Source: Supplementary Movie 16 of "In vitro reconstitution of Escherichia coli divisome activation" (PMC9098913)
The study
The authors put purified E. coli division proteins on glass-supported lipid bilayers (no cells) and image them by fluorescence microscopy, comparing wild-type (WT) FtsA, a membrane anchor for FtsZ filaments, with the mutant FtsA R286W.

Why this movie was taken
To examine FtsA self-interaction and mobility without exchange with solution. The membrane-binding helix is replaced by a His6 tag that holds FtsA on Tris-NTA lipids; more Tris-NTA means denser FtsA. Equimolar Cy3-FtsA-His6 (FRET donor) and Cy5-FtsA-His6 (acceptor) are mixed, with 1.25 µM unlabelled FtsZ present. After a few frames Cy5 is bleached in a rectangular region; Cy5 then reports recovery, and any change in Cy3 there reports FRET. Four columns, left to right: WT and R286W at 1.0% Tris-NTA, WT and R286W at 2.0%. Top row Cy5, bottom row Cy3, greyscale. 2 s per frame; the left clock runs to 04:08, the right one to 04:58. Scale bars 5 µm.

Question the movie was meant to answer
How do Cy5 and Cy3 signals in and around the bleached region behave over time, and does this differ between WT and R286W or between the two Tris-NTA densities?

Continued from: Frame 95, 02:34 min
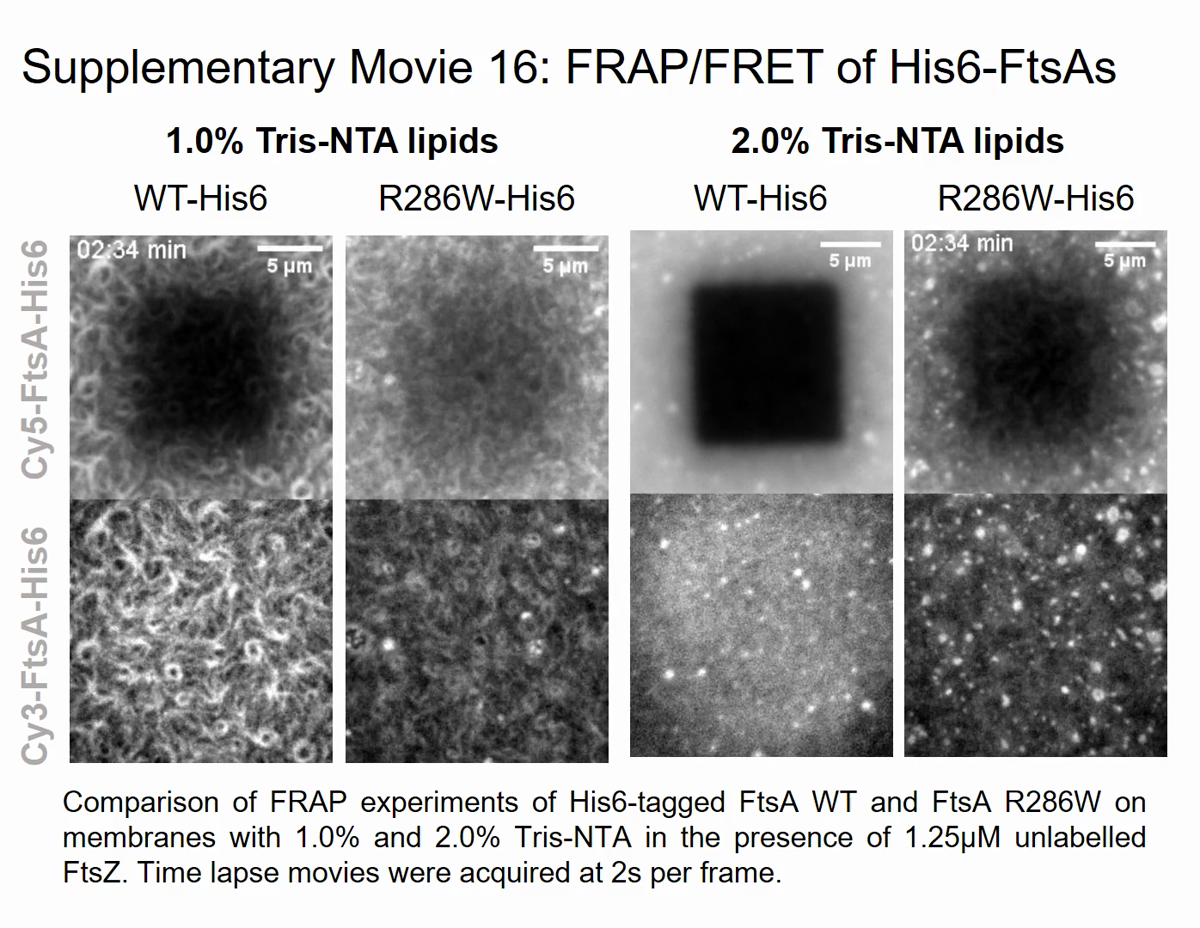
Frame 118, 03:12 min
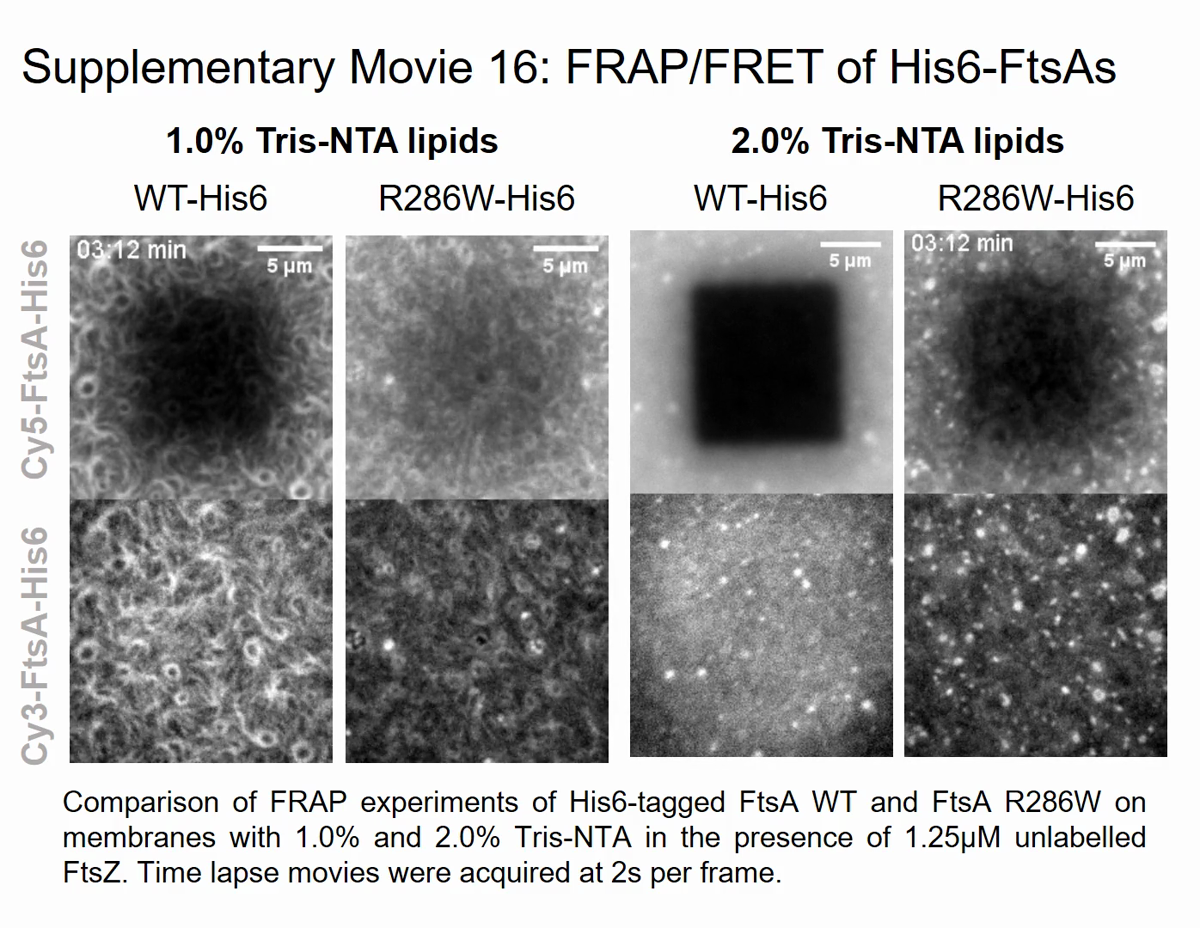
R286W FtsA is still redistributing, though more slowly, while the filament patterns keep turning over. At 1.0% Tris-NTA its core Cy5 creeps up to about half the surrounding level. Fine streaks run inward across one border, and Cy3 strands shift around fixed spots and rings, so R286W probably still follows moving FtsZ filaments. The slowdown could reflect a weaker gradient or a slow bound fraction. At 2.0%, R286W's core stays dark, with slightly clearer mottling between stationary clusters, so denser FtsA still fills the area more slowly.

WT FtsA remains the least mobile. At 1.0%, dim Cy5 arcs stand out more clearly around and just inside the dark area, but the centre does not fill. The 2.0% WT record ended at 02:38 and is held as a still from then on, so its unchanged edge no longer says anything about mobility. WT's Cy3 network at 1.0% gradually becomes hazy again while Cy5 rings sharpen. These opposite changes suggest focus drift with a small offset between channels, rather than bundles loosening or FRET returning.

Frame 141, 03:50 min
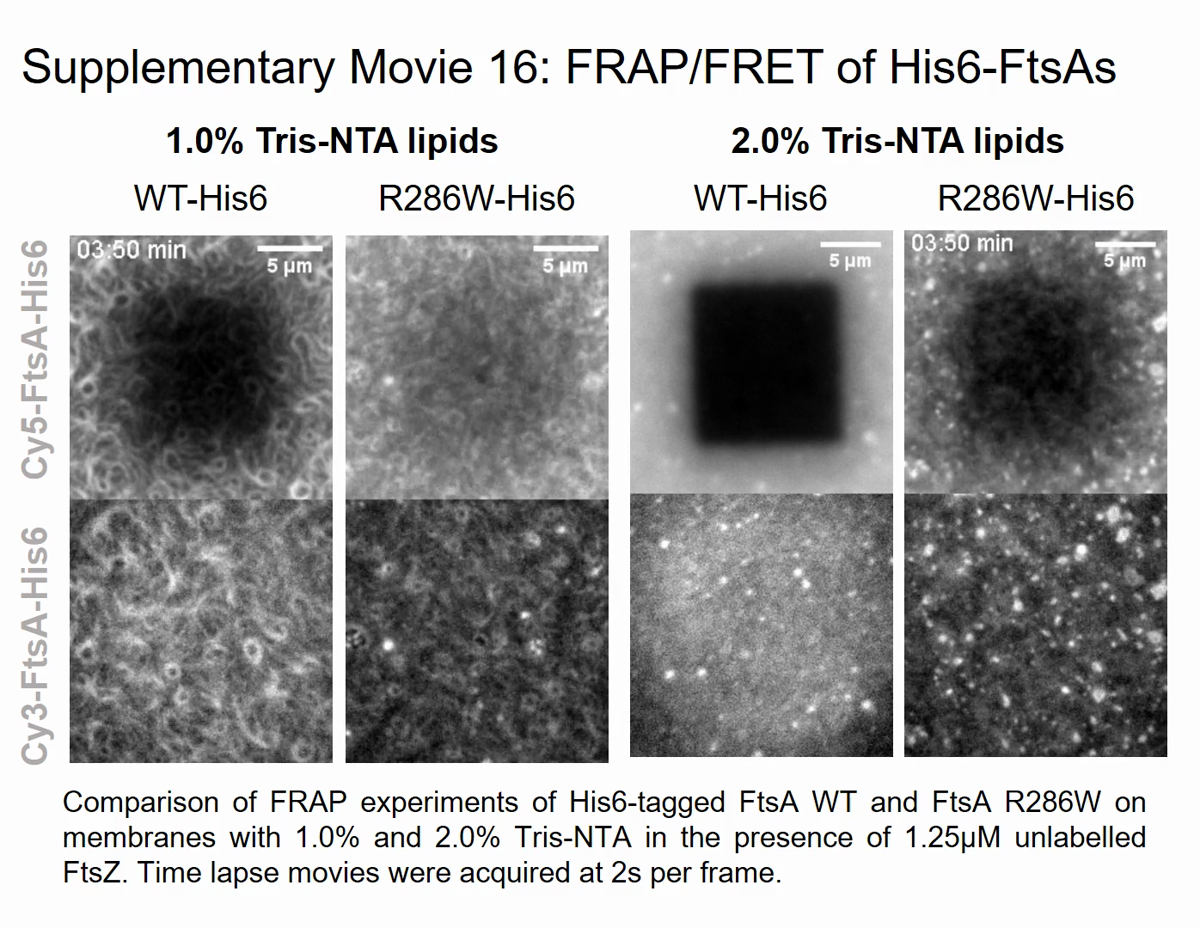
R286W FtsA recovers more slowly now at 1.0% Tris-NTA without having stopped: core Cy5 edges up to a little under three fifths of the surrounding level. The inward streaks along its border have become less distinct, so this filament alignment changes within tens of seconds and need not mark a steady inflow. Its Cy3 strands keep changing around fixed spots. At 2.0%, R286W still creeps inward, leaving a slightly rounder, more mottled core between stationary clusters, consistent with a slow mobile pool.

WT FtsA at 1.0% remains locally dynamic but travels little. Its Cy5 arcs around the dark area change shape, and very dim strands cross the interior without filling it; these could be few arrivals or incompletely bleached molecules gathered on filaments. Cy3 grows steadily hazier while a central ring and a long arc persist and Cy5 stays crisp, again favouring focus drift, with some Cy3 bleaching also likely, over restored FRET. The 2.0% WT carpet is still only the held last image, so it adds no evidence on recovery or on its Cy3.

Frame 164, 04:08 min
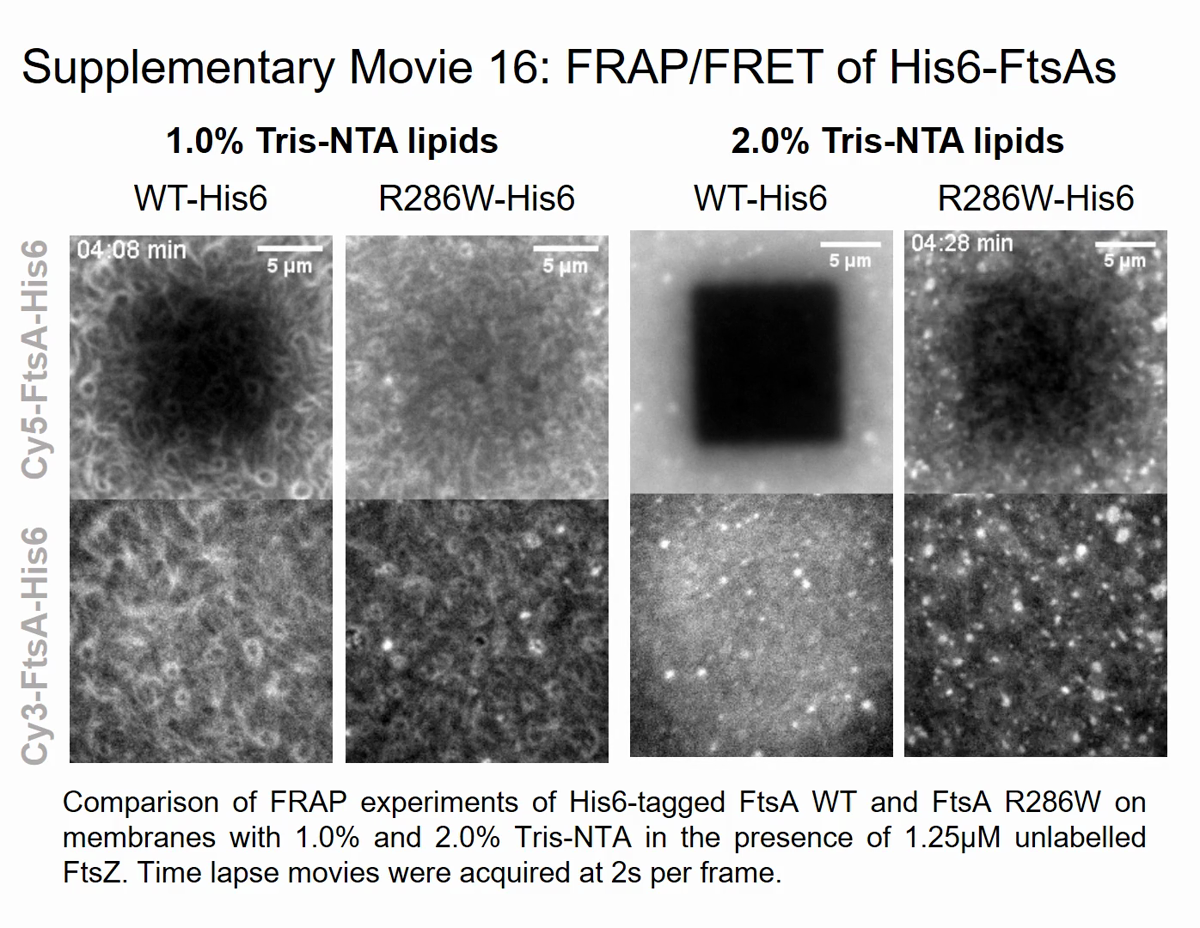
R286W FtsA at 1.0% Tris-NTA ends its record still filling slowly, with core Cy5 at about 60% of its surroundings. Fine Cy5 streaks again run inward across one border, so filaments there probably realign repeatedly. This alignment alone does not show net inflow. Cy3 strands and small rings still shift around fixed spots and the central gap.

WT at 1.0% still reorganises locally with almost no refilling: its Cy5 strands curl into dim small rings inside the dark area, while Cy3 stays hazy around persisting rings. Its core ends at about 7% of the surrounding Cy5. Both 1.0% records stop at 04:08, so their later stillness is the end of data, not arrested dynamics.

Of the four membranes only R286W at 2.0% runs on, here to 04:28. Its core remains dark but mottled, its faint fibrous texture changing between fixed clusters while a little more Cy5 seeps in. The 2.0% WT carpet had already stopped at 02:38; its sharp edge shows FtsA nearly immobile for about two and a half minutes after the bleach, and nothing beyond that.

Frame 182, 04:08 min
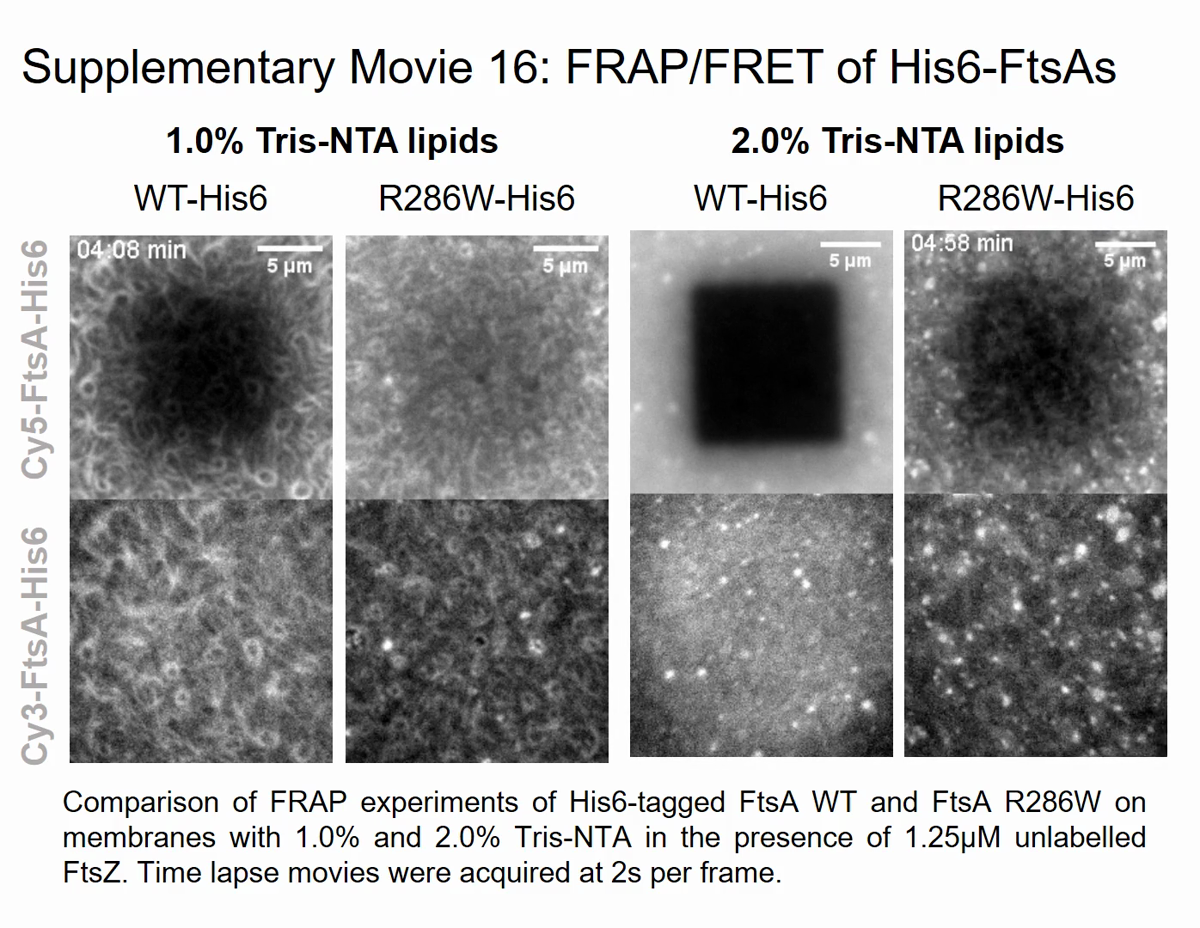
R286W FtsA at 2.0% Tris-NTA, the only membrane still being recorded, keeps rearranging locally while its core Cy5 creeps up only slightly over the last half minute, to about 14% of the surroundings. Faint curved strands inside its dark core change from moment to moment between fixed clusters, so the returned molecules probably still follow FtsZ filaments, while crowding or a slow bound fraction limits further filling. Its Cy3 clusters soften in the last seconds as the layer between them grows hazier, the reverse of the early sharpening; this supports a focus shift rather than a FRET change.

Overall, R286W recovers further than WT at both densities, and higher density slows both proteins. WT's stronger Cy3 rise on bleaching, together with its poor mobility, fits more extensive self-association, with R286W forming smaller or looser assemblies. Electron microscopy on lipid monolayers agrees: WT FtsA forms closed mini-rings, R286W mostly arcs and short single filaments [PMC7613929]. The images alone cannot separate specific oligomers from crowding.

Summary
FtsA ties treadmilling FtsZ filaments to the membrane; here His6 holds it on Tris-NTA lipids, so Cy5 refills mainly by lateral movement. At 00:00, WT at 1.0% forms rings and bundles, R286W a diffuse, weakly patterned layer. At 2.0%, WT forms an even carpet with sparse puncta, R286W many clusters.

Bleaching at about 00:10 removes Cy5 acceptors. WT Cy3 rises strongly at both densities (to roughly 1.6-1.8 times), R286W Cy3 only by about 15-30%. By 00:40 R286W at 1.0% has a blurred edge and an interior haze. Its core reaches over a third of the surrounding Cy5 by 01:56 and about 60% at 04:08, slowing but still rising. R286W at 2.0% fills inward more slowly, leaving a mottled dark core at about 14% at 04:58. WT at 1.0% softens its border and shows dim strands inside, but the core is only about 7% at 04:08. The 2.0% WT carpet keeps a sharp edge, with its core near 2%, until its record ends at 02:38; after that the panel is a still. FtsA patterns at 1.0% and in the R286W core keep rearranging, probably following unlabelled FtsZ.

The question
The movie answers the mobility part clearly. R286W Cy5 recovers further than WT at both densities, and higher density slows both proteins; 00:40, 01:56 and the last real frames (04:08 for both 1.0% samples, 02:38 for WT and 04:58 for R286W at 2.0%) show this.

It answers the FRET part partly. WT's larger Cy3 rise, visible between 00:08 and 00:10 and still present at 00:40, indicates more donor quenching and therefore closer packing or more self-association than R286W. In R286W at 1.0% the Cy3 excess over the surroundings shrinks from about 25% to 8% as Cy5 refills, the direction expected if acceptors return. But the WT excess shrinks too while its core Cy5 stays almost absent, so Cy3 bleaching contributes and FRET return cannot be proved. Focus drift blurs WT Cy3 patterns at 1.0% without explaining their loss of average brightness. A display change at the bleach prevents measuring efficiencies, and the images cannot separate oligomers from crowding.

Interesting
1. WT at 1.0% rearranges with little refilling: dim Cy5 arcs and small rings change inside the dark area from 03:12 to 04:08. Filaments may reorganise FtsA over short distances while long-range diffusion stays slow. Moderately sure. Test: single-molecule tracking of FtsA with labelled FtsZ, with and without GTP turnover.

2. Dense WT shows no filament pattern, although WT at 1.0% is strongly patterned. FtsZ need not be missing: in the paper's companion Movie 14, labelled FtsZ still forms a network over an even WT-His6 layer at 2.0%. A nearly immobile FtsA layer is probably unable to follow FtsZ; that cause is a guess. Test: track single FtsA molecules under labelled FtsZ while diluting FtsA on the same lipids.

3. R286W clusters at 2.0% persist in Cy3 within the bleached area, yet at their positions Cy5 ends only about 20% above the local background, against about twofold before the bleach, while faint fibres return. Clusters may be a slowly exchanging pool or lipid-linked patches. They are far sparser on the R286W-His6 membrane at 2.0% in companion Movie 15, so they may vary between membranes. Moderately sure, because incoming Cy5 is limited. Test: bleach single clusters, label lipids, and omit FtsZ.

